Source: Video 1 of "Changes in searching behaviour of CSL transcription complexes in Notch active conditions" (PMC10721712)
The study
The authors use single molecule localisation microscopy in living, dissected salivary glands of third-instar Drosophila larvae, whose large nuclei hold polytene chromosomes. They track individual molecules of CSL and its partner proteins, with Notch signalling inactive or ectopically activated.

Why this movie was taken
It is part of the basic description of CSL without Notch activity (control glands, UAS-LacZ driven by 1151-Gal4). CSL carries a HaloTag and is expressed at endogenous levels from a genomic rescue construct. A limiting dose of TMR Halo ligand (10 nM, 15 min) labels only a sparse subset, so that single labelled molecules can be resolved as bright spots on a dark grey background. One greyscale panel, a region around a nucleus; the nuclear outline is not marked. Exposure 10 ms under continuous 561 nm illumination; the printed clock runs from 0 to 49 s. Scale bar 10 µm.

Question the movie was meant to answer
How do individual CSL molecules behave in a nucleus where Notch signalling is inactive?

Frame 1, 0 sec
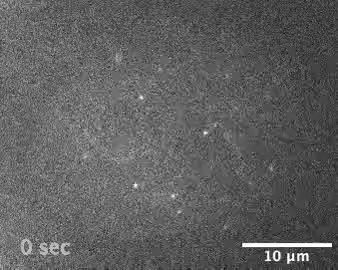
CSL is the DNA-binding protein through which Notch controls its target genes. When Notch is active, its cleaved intracellular domain enters the nucleus and joins CSL and Mastermind to drive transcription; without it, CSL can pair with co-repressors such as Hairless. Work in other systems suggests that CSL alternates between diffusing through the nucleoplasm, brief non-specific contacts with chromatin and longer binding at its recognition motifs. Here Notch is inactive, so the experiment asks how much CSL still engages the polytene chromosomes, and for how long. Only a sparse fraction carries the dye, so most of the CSL in this nucleus is unseen.

At the start, about four labelled CSL molecules form compact, bright spots, scattered singly across an area of roughly 20 µm, plausible for one of these giant nuclei. A freely diffusing protein would probably travel several hundred nanometres within the 10 ms exposure and smear, so these molecules were nearly stationary during it, consistent with chromatin contact even without Notch. Several fainter, more diffuse spots may be molecules that are moving or lie above or below focus. No cluster marks a preferred locus among the labelled molecules, and a single frame cannot tell a passing contact from stable binding.

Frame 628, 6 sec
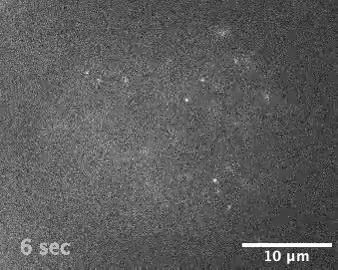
CSL keeps exchanging at the chromatin: most labelled molecules stop only briefly, while a few hold one position for seconds. The four bright molecules seen at the start are lost after 0.3 to 0.7 s, and others appear singly elsewhere in the nucleus. Bleaching or movement out of focus could explain the losses, but bleaching cannot explain the arrivals, which probably come from diffusing or out-of-focus CSL.

Some molecules persist against this turnover. One fainter molecule present at the start stays until 3.4 s, another holds from 0.2 to 2.3 s and a third, brighter one from 1.1 to 3.5 s. One of the two brightest at 6 s has been in place since 4.8 s. None shifts by more than about 0.1 µm or shows a clear gap at 0.09 s sampling, so each is probably one molecule bound to chromatin, although very fast replacement would look the same. A dimmer molecule settles at 3 s and is still there at 6 s. Another stay, from 2.9 to 5.5 s, lies at or just outside the apparent nuclear edge, so its link to chromatin is less sure. The longer stays may reflect recognition motifs or co-repressor partners, but the movie does not show which. Still no lasting cluster marks a favoured locus.

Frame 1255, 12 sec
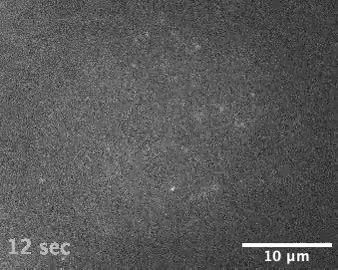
CSL keeps turning over at the chromatin, and it now shows three behaviours: brief visits, stays of seconds and slow local wandering. The dim molecule that settled at 3 s is still at its site at 12 s, about 9 s later and without a clear break. A second faint molecule about 2.3 µm away holds from 9 to 12 s, and two others on the same side stay from 6.6 to 10.4 s and from 7.2 to 8.9 s. The brightest molecule at 10 s keeps its place through 12 s but falls to about a third of its brightness at 12.4 s; bleaching of one of two molecules, a shift in focus or replacement by a dimmer molecule could explain this. The single bright molecule left at 12 s has been in place since 11.3 s.

Holding position for seconds fits binding to chromatin, so even without Notch some CSL probably engages sites for longer than a passing contact. From 7.9 to 9.5 s, by contrast, what is probably one bright molecule near the nuclear edge shifts by about 0.3 µm every 0.09 s within a region of about 1.5 µm. That is much slower than free diffusion would carry it and could be repeated short contacts along chromatin or confinement by the chromosomes. The longer stays occupy separate positions, so they do not mark one shared locus. The low count at 12 s is within the fluctuation of such sparse labelling.

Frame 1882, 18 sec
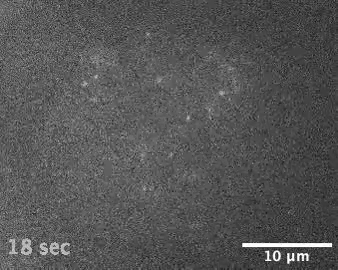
CSL continues to mix long stays, short visits and local movement. The bright molecule left at 12 s holds its site until 15.1 s, 3.8 s in all, at nearly constant brightness and then disappears within about 0.2 s. That fits one bound molecule that is released or bleached. Two others hold for about 2 s, from 12.7 to 14.7 s and from 13.4 to 15.6 s, while the brightest molecule at 13 s lasts about 1 s. A dim molecule that settled at about 12 s elsewhere in the nucleus still holds its place at 18 s.

From 15 to 17 s, two or three molecules lie within about 2 µm of each other near one side of the nucleus. One stays put from 14.8 to 17.6 s, but the others appear at positions about 1 µm apart, probably reflecting turnover or local movement. By 18 s this group is gone, so it is not evidence of a stable hub. On the opposite side, from 16.9 to 18.4 s, what is probably one bright molecule wanders in steps of about 0.35 µm per 0.09 s within less than 2 µm, joined by a second at 17.8 s. Such CSL is neither fixed nor free, perhaps making repeated weak contacts with one stretch of chromosome. At 18 s about six clear molecules are scattered singly. Despite continuous illumination, unbleached CSL still arrives.

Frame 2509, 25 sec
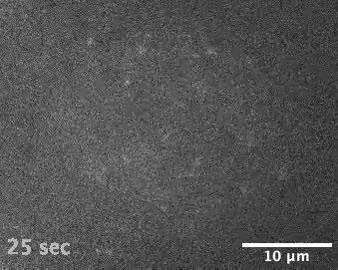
CSL still turns over at the chromatin, but dim molecules at two sites outlast the rest. One inside the nucleus, in place since about 12 s, holds until 24.7 s, and its signal then falls to background. The other, on the nuclear rim, has been there since about 10 s and remains at 25 s. It is so faint that it drops in and out of single frames, but its averaged signal never returns to background, so it gives no evidence for repeated visits by different molecules. Stable binding would explain both, although the rim spot could be dye or CSL held outside the chromatin.

Most brighter molecules are more transient: the two brightest at 19 s are gone by 20 s, and the brightest at 20 s is gone by 21 s. A few last for 2 to 3 s, including one from 17.9 to 20.7 s and one from 21.2 to 24.0 s that shifts slightly as it stays. Another, present from 23.3 s, still holds at 25 s. This spread suggests a mixture of short and longer contacts without Notch activity.

By 25 s no molecule is bright. Bleaching may contribute, but CSL numbers recovered after the earlier dip, so chance or focus remains possible.

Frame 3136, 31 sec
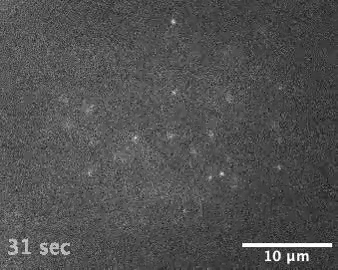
CSL numbers recover at the chromatin, so the low count at 25 s was mostly a passing dip and not exhaustion of the label. About a dozen molecules are visible at 31 s, most of them singly. Under continuous illumination, this means unbleached CSL is still arriving, probably from out of focus or from the diffusing pool.

The clearest long stay inside the nucleus is a bright molecule that holds from 26.3 to 30.2 s within about 0.1 µm, which fits one CSL bound to chromatin. A faint spot toward one edge holds from about 25 to 31 s, but it lies at or just outside the apparent nuclear boundary. It is the size of a single molecule and switches on and off, so a fixed camera defect is unlikely, but it may not be CSL on chromatin. An equally faint spot well outside the nucleus has held its place since about 24.5 s, which shows that dim, immobile label can exist away from chromatin. The dim spot on the nuclear rim disappears at about 29.7 s.

Other CSL stays are shorter or still under way: one ends at 26.6 s after 3.3 s, another holds from 28.0 to 29.3 s, and two that began at 29.1 and 29.3 s are still there at 31 s. One of these gains a brighter neighbour about 1.4 µm away at 31 s, too brief an encounter to indicate a hub. Long binding without Notch remains the minority behaviour.

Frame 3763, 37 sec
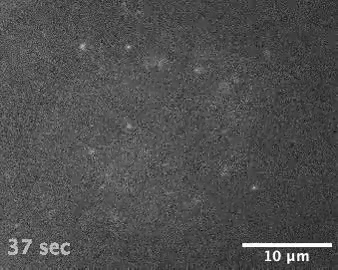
CSL continues its rapid exchange, with a few longer stays on the chromatin. One molecule in place since 29.1 s holds its position to 33.5 s; another, compact one stays from 34.2 to 36.6 s. Binding to chromatin would explain both; release, bleaching or loss of focus could end them. A dimmer molecule settles at 33.2 s and has not moved by 37 s.

The brighter neighbour that appeared at 31 s is a brief visit, but it leaves a persistent dim signal at the same place, within about 0.3 µm. From 32.4 s to the end of this interval that signal is present in most frames, with no gap longer than about 0.3 s. It looks slightly blurred, so one molecule bound a little out of focus explains it better than a series of visits. Its original partner is already gone at 32 s, so the pair is still not a hub.

Most bright CSL molecules are transient: three along one side at 34 s are gone at 35 s. The brightest molecules at 37 s are new arrivals, so unbleached CSL still supplies the exchange.

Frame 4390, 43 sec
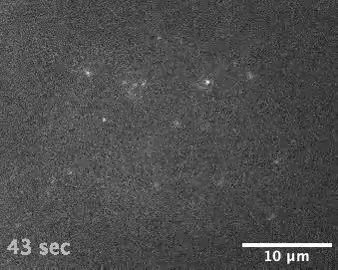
CSL continues to visit chromatin briefly across the nucleus, with a minority staying for seconds. Most bright molecules are lost within a second, including the brightest ones at 41 and 42 s. The brightest at 39 s is not released straight away: what is probably the same molecule wanders within about 1 µm until 40.3 s, moving about 0.4 µm every 0.09 s. It is therefore not fixed, yet it stays in one neighbourhood, perhaps through repeated weak contacts or confinement by chromatin. About a dozen labelled molecules are visible at 43 s, so unbleached CSL still supplies the exchange.

Against this turnover, the dim molecule that settled at 33.2 s still holds its position at 43 s. More than 10 s at one point, with less than about 0.1 µm of scatter and no clear gap, fits stable binding, although so dim a spot cannot be proved to be CSL. A blurrier signal holds at another site from about 38 to 40 s, probably CSL bound slightly out of focus.

At 43 s three molecules lie in a row within about 2 µm. None was clear at 42.8 s, but by the end of the interval one has held its position for about 1 s, a second for 0.4 s, and the third has just arrived. They look like separate bound molecules and not one in motion; whether they share a locus or are chance neighbours is open.

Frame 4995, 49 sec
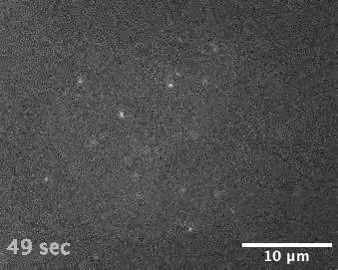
CSL keeps exchanging to the end, and some small regions receive it more than once. The brightest molecule at 43 s stays, dimmer, until 44.9 s. After a gap of almost 1 s, CSL appears about 0.9 µm away at 45.8 s, and at 46.1 s a second spot lights up near the original site while the first is still visible. At least two molecules therefore use this region. The second holds until 48.2 s, and only a faint signal remains there at 49 s. Elsewhere a molecule stays from 46.3 to 49.1 s at the same point, within about 0.2 µm, as the stay seen from 34 to 36 s. An accessible or motif-bearing region could draw CSL back in this way.

The dim molecule in place since 33.2 s goes at 44.5 s, after about 11 s, and the row of three is gone by 44.9 s, so it was not a lasting hub. Other stays last 1 to 2 s, while most molecules are seen only once.

After a dim moment at 48 s, two bright new arrivals at 49 s show that labelled CSL is not exhausted. Taken over the whole recording, the visits are not spread evenly: they gather in patches and bands with gaps between them, as expected if CSL stops mainly on the parts of the polytene chromosomes that lie in focus. Without Notch, CSL visits are mostly brief, with a minority of longer or repeated stays.

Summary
CSL is the DNA-binding protein of the Notch pathway. With Notch inactive, it has no Notch intracellular domain to work with and may pair with co-repressors such as Hairless. In this nucleus, sparsely labelled CSL exchanges continually at what is probably polytene chromatin. At 0 s, four bright, compact molecules are nearly stationary, and all are lost within 0.3 to 0.7 s. Most later bright molecules are just as transient: fewer than one in ten stays in view at one place for more than 1 s. A minority hold for 2 to 4 s, for example at 1-3, 11-15, 26-30, 29-33 and 34-36 s. A few dim spots hold for about 10 s or more, at 3-13, 12-24 and 33-44 s. Other bright molecules wander slowly within 1 to 2 µm, at 8-9, 17-18 and 39-40 s. Few molecules are visible at 12, 25 and 48 s, but new bright ones follow each time, and the number seen does not decline over the recording. Visits gather in patches and bands with gaps between them, but no lasting cluster forms.

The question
The movie answers partly. Without Notch activity, individual CSL molecules mostly stop briefly, sometimes hold a position for seconds and sometimes wander locally. At 0.09 s sampling the longer stays show no clear gaps, so most are probably single molecules, although faster replacement cannot be excluded. Bleaching and focus shorten apparent stays, but in the companion histone movie at the same exposure about 30-40% of molecules last more than 1 s, against about 6-9% here, so bleaching alone is unlikely to explain the brevity of CSL visits. Earlier work in Notch-inactive salivary glands agrees: fluorescence recovery fitted 25-35% of CSL bound, for about 0.5-2 s (PMC5855320). Chromatin is not marked here, freely diffusing molecules are hard to follow, and the bound fraction needs tracking of many molecules. Any effect of Notch needs the activated nuclei.

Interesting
1. CSL returns to small regions. Two molecules are seen together about 1 µm apart at 46 s in a region occupied since 43 s, and a site used at 34-36 s is used again at 46-49 s. Visits more than 3 s apart fall within 0.3 µm of each other nearly twice as often as an even spread predicts. Accessible or motif-bearing chromatin might recapture CSL. Confidence is moderate for the uneven pattern and low for the cause, since only chromosomes in focus are seen. A chromatin marker and a tagged target locus would test this.

2. A few dim spots far outlast the rest, the longest clearly inside the nucleus at 12-24 and 33-44 s. They could be CSL at recognition motifs or held by Hairless. Confidence that the stays occur is high, but low that they are chromatin-bound CSL: they are dimmer than most single molecules, the 25-31 s spot lies at or just outside the nuclear edge, and an equally dim spot well outside the nucleus holds from 24 s to the end. DNA-binding-defective CSL, Hairless depletion, a dye-only control and time-lapse imaging with dark intervals would separate these possibilities.

3. Some CSL is neither fixed nor free: bright molecules move about 0.3 to 0.5 µm per 0.09 s yet stay within 1 to 2 µm for a second or more. Weak contacts along a chromosome, or confinement by it, might keep CSL near potential targets. Confidence is moderate for the movement and low for the cause. Tracking every 10 ms frame in CSL that cannot bind DNA would test it.

